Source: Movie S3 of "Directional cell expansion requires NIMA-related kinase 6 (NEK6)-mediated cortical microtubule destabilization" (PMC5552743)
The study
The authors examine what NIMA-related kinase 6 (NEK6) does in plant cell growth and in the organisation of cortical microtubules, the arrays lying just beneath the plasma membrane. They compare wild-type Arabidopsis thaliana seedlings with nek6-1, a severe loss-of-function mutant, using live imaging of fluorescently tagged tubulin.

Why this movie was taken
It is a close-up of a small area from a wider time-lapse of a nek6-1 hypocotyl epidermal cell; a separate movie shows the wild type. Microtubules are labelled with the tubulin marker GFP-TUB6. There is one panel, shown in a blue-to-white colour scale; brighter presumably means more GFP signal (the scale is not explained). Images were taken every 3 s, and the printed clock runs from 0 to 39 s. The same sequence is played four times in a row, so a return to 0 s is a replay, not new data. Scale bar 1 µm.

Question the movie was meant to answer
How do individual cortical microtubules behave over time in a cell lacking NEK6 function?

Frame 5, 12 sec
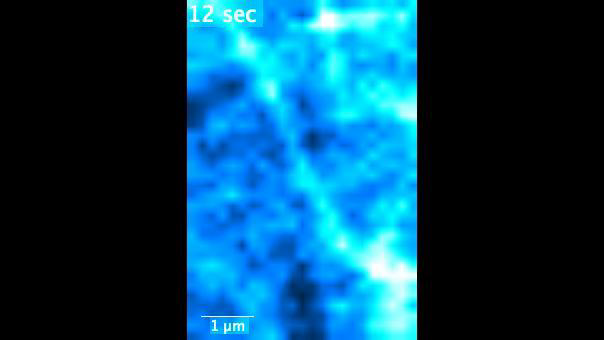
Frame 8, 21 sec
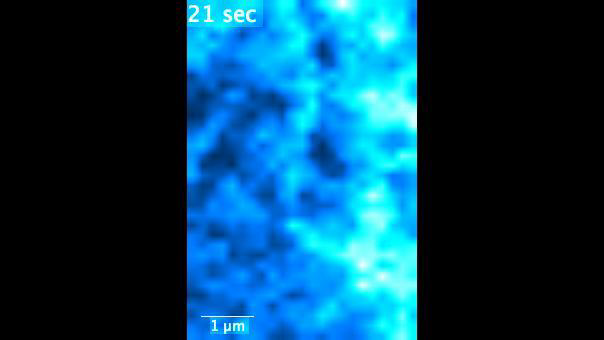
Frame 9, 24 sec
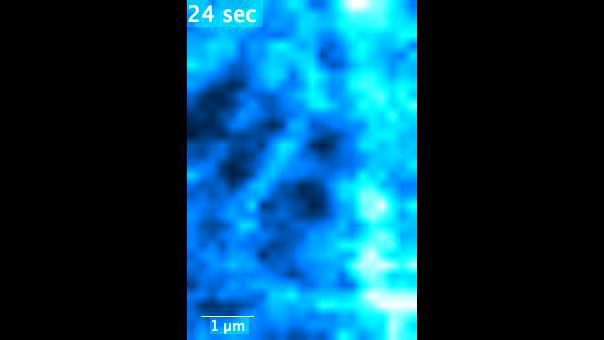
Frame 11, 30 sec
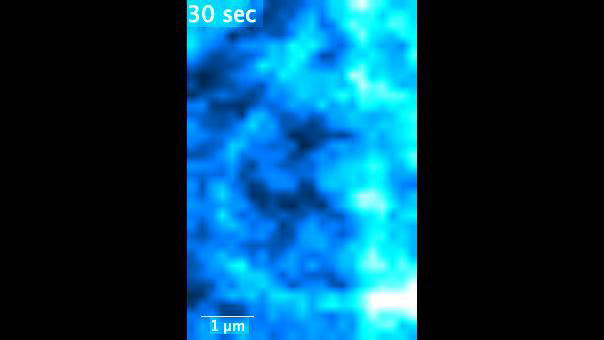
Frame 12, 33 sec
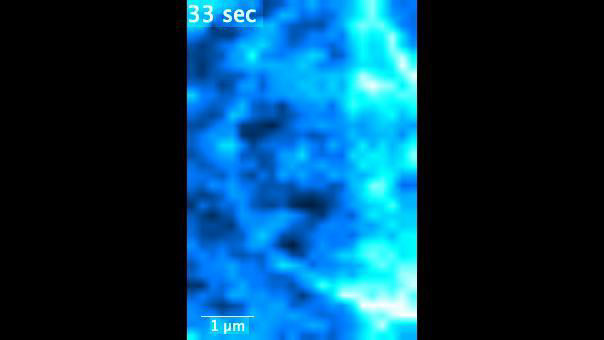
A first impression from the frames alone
A cortical microtubule appears to bow sideways and reverse its slant without passing through growth or shrinkage. Seen: at 12 s the line slants toward the cluster. At 15-18 s a fainter line is nearly longitudinal. At 24 s a bright straight stretch slants away from the cluster, and by 30-33 s a faint bowed line lies farther out. Established: end growth and shrinkage cannot carry a polymer's side laterally, and plant cortical microtubules normally stay in place along their length. Inference: one poorly attached polymer, held at the cluster, is pushed or fed out and reverses its oblique angle within about 12-15 s. If such a polymer guides cellulose synthase, its track would be unreliable. Identity between frames is uncertain because the line is faint at 15-18 s and again at 30-33 s.

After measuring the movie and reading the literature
Known sideways bending of a plant microtubule
In one cell of a plant mutant lacking the kinase NEK6, a faint microtubule near a crossing point seems to swing sideways by about a micrometre and reverse its slant within some 15 seconds, which is the very bending event the authors trace in their own figure.

Plant cortical microtubules usually stay where they are along their length and change by growing or shrinking at their ends (established knowledge). The first reader noticed a line in a nek6-1 hypocotyl cell that seems to bow sideways and reverse its slant. First, the limits. This is 1 event in 1 cell; the replays are exact copies. Whether the successive lines are one polymer could not be tested, because nothing marks its lattice and frames are 3 s apart. My comparison with wild type failed its positive control.

What is seen holds up. The line slants 20-30° toward the bright cluster at 12 s, is near upright and faint at 15-21 s, and slants about 35° the other way at 24-27 s. At mid-height it shifts about 1.4 µm between 12 and 33 s, while drift is under 0.1 µm.

The authors drew this event. Figure 3a traces it in blue beside a crossover, and the legend calls it a microtubule-bending event. I digitised the nine traces by eye. With their time zero at movie 9 s, 8 of 9 fit their own frame best among 14, and no shuffling of frames did as well. Against moved copies of themselves, 8 of 9 score at P below 0.05, but only 1 of 9 after correction, and the 30 s frame does not pass at all. A blind path finder beat its null only at 0 and 12 s. Other lines of similar slant lie to the left at 21-24 s, and the position jumps up to 0.9 µm between 27 and 30 s. Since the traces were drawn on these pixels, they confirm the match to the figure, not identity.

The reader's interpretation is therefore partly supported. Sideways bending of a weakly attached polymer is the best reading, about 70%. Trapping at the crossover is the authors' inference. Pushing, feeding out and any effect on cellulose synthase are untested here.

Nor is such behaviour special to the mutant: the paper counts detachment at similar frequency in wild type and nek6-1 cotyledon cells, lasting longer in the mutant. The nearest other paper I opened describes a wild-type microtubule that partly detaches, swings, stalls at another and bends. Figure 2 marks bent microtubules in still images, and Figure 5l,m shows other detached ones.

A dark patch about 3 µm wide appears at the site from 39 s, but after the bow. Verdict: real, and already in the source paper; only the numbers are added.

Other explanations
1. Different microtubules fading in and out of focus.
For: other -25 to -35° lines at x about 15-42 px at 21-24 s and a -30° line at x=27 at 9 s; weak frames; 3 s sampling; the jump at 27-30 s.
Against: intermediate slants in order; one offset aligns the traces, though this agreement would also arise if the authors linked separate lines.
About 25%.

2. Field drift or display artefact.
Against: drift under 0.1 µm; the same event is in S2.
Under 2%.

3. Driving force, if it is bending: (a) axial compression against the crossover; (b) actomyosin-driven flow; (c) an unlabelled body moving beneath the cortex. A dark patch about 3 µm wide appears at the site from S3 39 s, falling to about 0.6 of the cell mean by 48-60 s; only 1% of random sites dip as deep. Against (c): the patch forms after the bow, I chose the site after seeing it, and focus change or local depolymerisation would also do. The data do not choose among these.

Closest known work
PMC5552743 (source; opened): the same event, drawn and interpreted. Only the angle and displacement numbers are added here; no new biology is left.

PMC4715342 (nearest other paper; opened): in wild-type Arabidopsis a weakly anchored cortical microtubule partly detaches, swings, stalls at another microtubule and bends, presumably from continued polymerisation. Same in kind; differs in genotype and in having a visible growing end.

PMC5997327 (opened): clasp-1 endoplasmic microtubules bend and swing after failed cortical attachment; also mentions partly detached cortical microtubules in clasp-1. Different array and mutant.

PMC13714603 (opened): later NEK paper; the passages read restate NEK6 removal of aberrant microtubules and give no bending event.

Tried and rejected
- A perpendicular-displacement screen of S1 and S2: 0.26% of matched segments moved over 0.3 µm in wild type (39 segments) and 0.40% in nek6-1 (57). In the event window it followed near-static segments, with one 0.38 µm step elsewhere, and missed the known sweep; mismatched frame pairs also gave chance matches. No genotype conclusion. A first version crashed.
- The minimum-cost path beat its null only at 0 and 12 s; replaced by the trace test.
- The dark patch follows the bow and was not taken further.
- Searches for streaming-driven or organelle-driven buckling of plant microtubules returned nothing matching.
- Not possible here: following identity by lattice marks or faster frames.

